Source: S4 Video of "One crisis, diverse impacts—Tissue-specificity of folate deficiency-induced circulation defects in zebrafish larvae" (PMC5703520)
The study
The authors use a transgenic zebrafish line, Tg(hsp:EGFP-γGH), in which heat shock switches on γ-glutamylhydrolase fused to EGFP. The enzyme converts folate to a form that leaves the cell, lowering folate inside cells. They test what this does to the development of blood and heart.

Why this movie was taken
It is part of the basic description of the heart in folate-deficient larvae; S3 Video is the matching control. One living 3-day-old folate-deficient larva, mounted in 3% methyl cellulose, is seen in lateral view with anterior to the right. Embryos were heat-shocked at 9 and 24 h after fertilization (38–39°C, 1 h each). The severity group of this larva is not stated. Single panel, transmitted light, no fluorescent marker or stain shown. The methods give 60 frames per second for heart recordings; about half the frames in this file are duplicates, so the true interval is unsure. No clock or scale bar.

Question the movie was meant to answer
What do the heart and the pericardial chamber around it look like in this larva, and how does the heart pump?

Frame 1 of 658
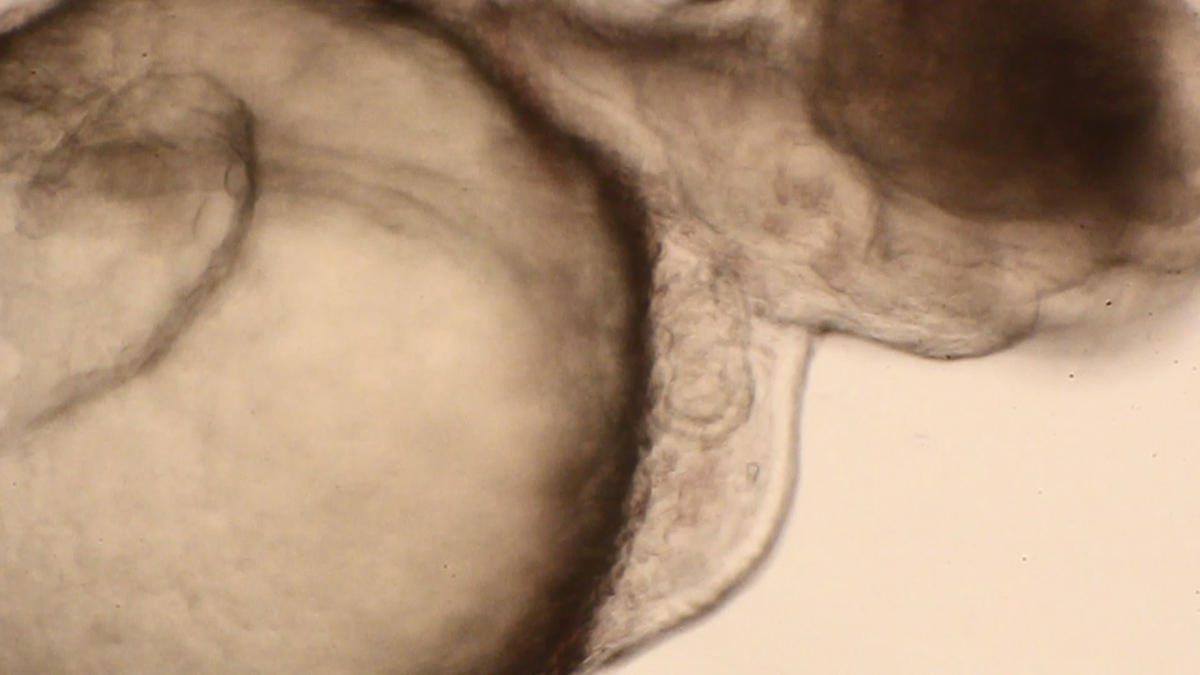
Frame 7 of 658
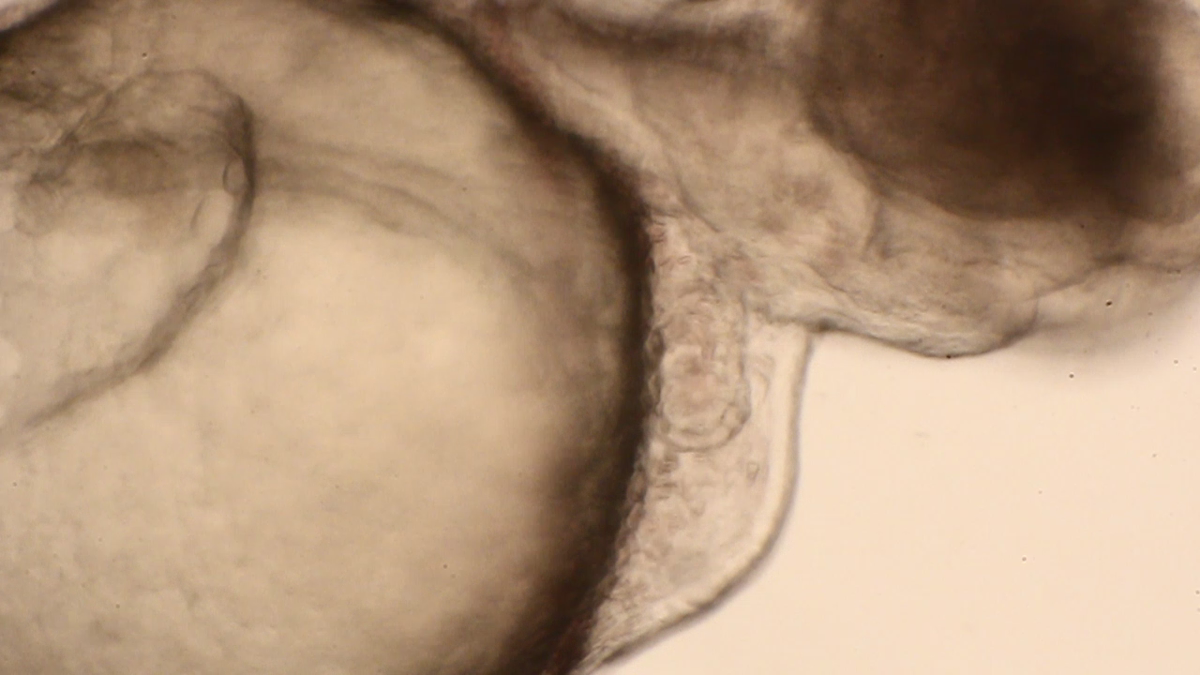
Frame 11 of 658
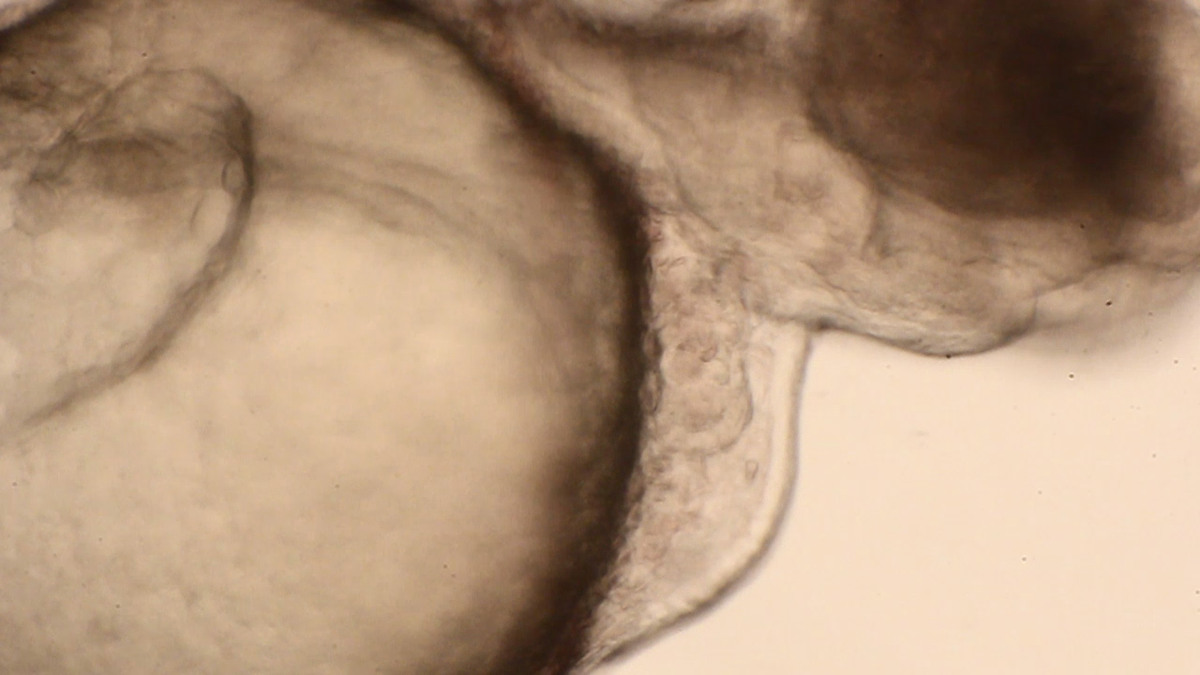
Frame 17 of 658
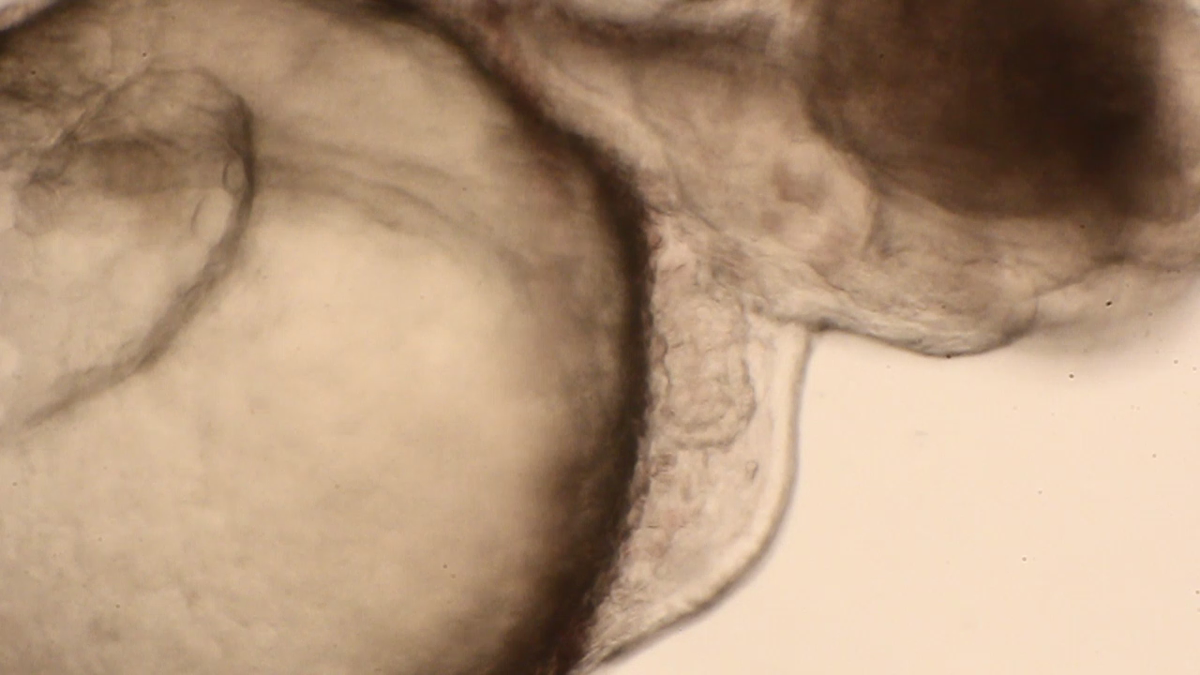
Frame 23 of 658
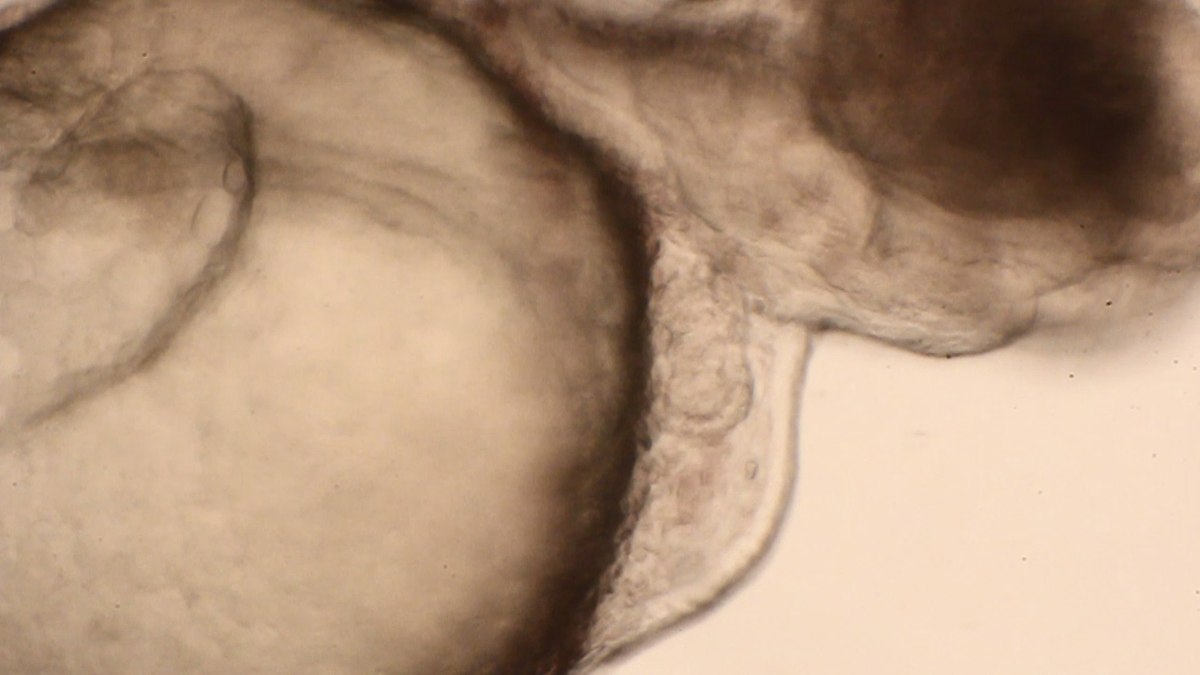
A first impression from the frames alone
A malformed-looking heart sits in a shallower, not swollen, pericardial chamber. Seen: the chamber is a thin strip beside a very large, rounded yolk, and my notes put its yolk-to-jaw depth at under half the matching control's if magnification is equal. Established: many zebrafish heart defects instead enlarge this space through edema. Inference: a retained yolk or delayed development may confine the heart and shape it mechanically, so the narrow heart could be partly secondary to lack of space.

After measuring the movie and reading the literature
Shallow heart chamber in folate-deficient fish: already pictured
In this one folate-deficient fish larva the heart sits in a narrow strip of space beside the yolk rather than in a swollen one, which the authors already marked in their own figure; whether lack of space deforms the heart was not tested, and nothing measured here favours it.

What could not be tested comes first: there is no scale, no matched mounting, no younger control and no yolk-reduced larva, so any cause of the chamber's shape is inference. The sample is one lateral and one dorsal folate-deficient movie, perhaps of the same fish.

The shape is real. In all frames viewed, the space between yolk and body wall is a strip along the yolk, whereas the control has a wedge opening toward the jaw. By hand outline, the widest circle that fits is 147 pixels against 223, and the outline is stretched, 413 by 176 against 357 by 260. Area is lower by about a quarter, but moving the outlines by 8 pixels spans 0.58 to 1.04, so a loss of total space is not shown. 'Under half' is true only along the line from yolk to jaw. The dorsal pair agrees, 125 against 286 pixels, though those larvae are rolled differently. Yolk radius is only about 9% larger. Zoom could not be verified; aspect ratio does not depend on it.

The mechanical reading is weaker. A gap of 50 to 78 pixels stays between heart edge and outer wall, while the heart edge moves by up to 30 pixels and the wall hardly at all. Part of that gap is skin and halo, an inner membrane may lie nearer, and the heart does lie against the yolk. Pulsing tissue fills about 58% of the outline against 66% in the control. One published section has the ventricle almost touching the wall; another shows open space. Heart tubes loop and form chambers in culture. Confinement is not excluded, but nothing here favours it.

The likeliest account is a retarded and malformed embryo whose small heart still hangs between head and yolk. The paper reports small eyes, curvature, delayed hematopoiesis and delayed neural crest migration, and antifolate embryos show delay with poorly looped hearts. Against pure delay, these hearts beat faster than controls. Heat shock alone is unlikely, since controls were heat-shocked.

The authors already show the feature. Figure 2 uses stills of these movies, with arrows on the altered chamber. Their text lists edema while citing the same panels; none is evident in S4 or S6, while a 5-day larva does bulge. Other folate-pathway models report edema. What remains new is rough numbers and that mismatch.

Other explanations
1) Yolk confines the heart and makes it narrow (first reader). The deciding tests (yolk reduction, stage-matched controls) cannot be run. FOR: heart lies against the yolk; S6 looks tight; in one FD section the ventricle nearly touches the wall. AGAINST: a gap to the outer wall remains through the beat and the wall stays still; a region ventral to the heart has no beating muscle, though blood streams along its yolk side; the FD AVC section shows clear space; the pulsing share of the chamber is no larger than in control; yolk radius only ~9% greater; zebrafish heart tubes loop and form chambers when explanted, though that does not test compression. About 8%.
2) Small heart first, cavity secondarily unexpanded. FOR: smaller chambers and reduced cmlc2. AGAINST: order in time cannot be seen. About 20%.
3) Mounting roll, head angle or zoom makes it look shallow. FOR: no scale; S5/S6 roll differs; eyes cropped; area range reaches 1.04. AGAINST: aspect ratio, independent of zoom, changes (2.3 vs 1.4), and it appears in two views. About 15% as main cause; it surely affects the numbers.
4) Heat shock alone. AGAINST: controls are heat-shocked, non-fluorescent embryos of the transgenic line. About 2%.

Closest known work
Nearest: PMC5703520 (source, opened): same movies and same feature, arrowed in Fig 2K,L. Left as new: only rough numbers and the text/movie mismatch over edema.
PMC3410756 (opened, passages): methotrexate/dhfr knock-down zebrafish show delay, short axis, linear or incompletely looped hearts; differs in ventral edema, not a shallow chamber.
PMC8773176 (opened, passages): antifolate, excess folate and mthfr mutants show pericardial edema and looping defects at 3 dpf; opposite sign of cavity size.
PMC3983514 (opened, passages): physical model in which looping is shaped by unequal growth of heart and pericardial cavity; the confinement idea in general form, not zebrafish yolk or folate.
PMC8354640 (opened, passages): zebrafish heart twisting is tissue-intrinsic and occurs in explants.
PMC6718381 (opened, passages): another paper on this FD line; the word search found no pericardial or delay description.

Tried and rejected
Eye circle fits to calibrate zoom (residual 17-23 px) and threshold eye width (cut by frame edges): neither usable. Automatic chamber depth: worked in the control, failed in S4 because the wall halo breaks the threshold; replaced by hand outlines with an 8 px sensitivity test. Drift, brightness and identical consecutive kept frames checked; none creates the shape. Searches for a smaller pericardium and for yolk confinement in zebrafish gave no direct match, which is weak evidence since the search covers titles and abstracts only. Simple delay as the sole cause: weakened by the faster beat.

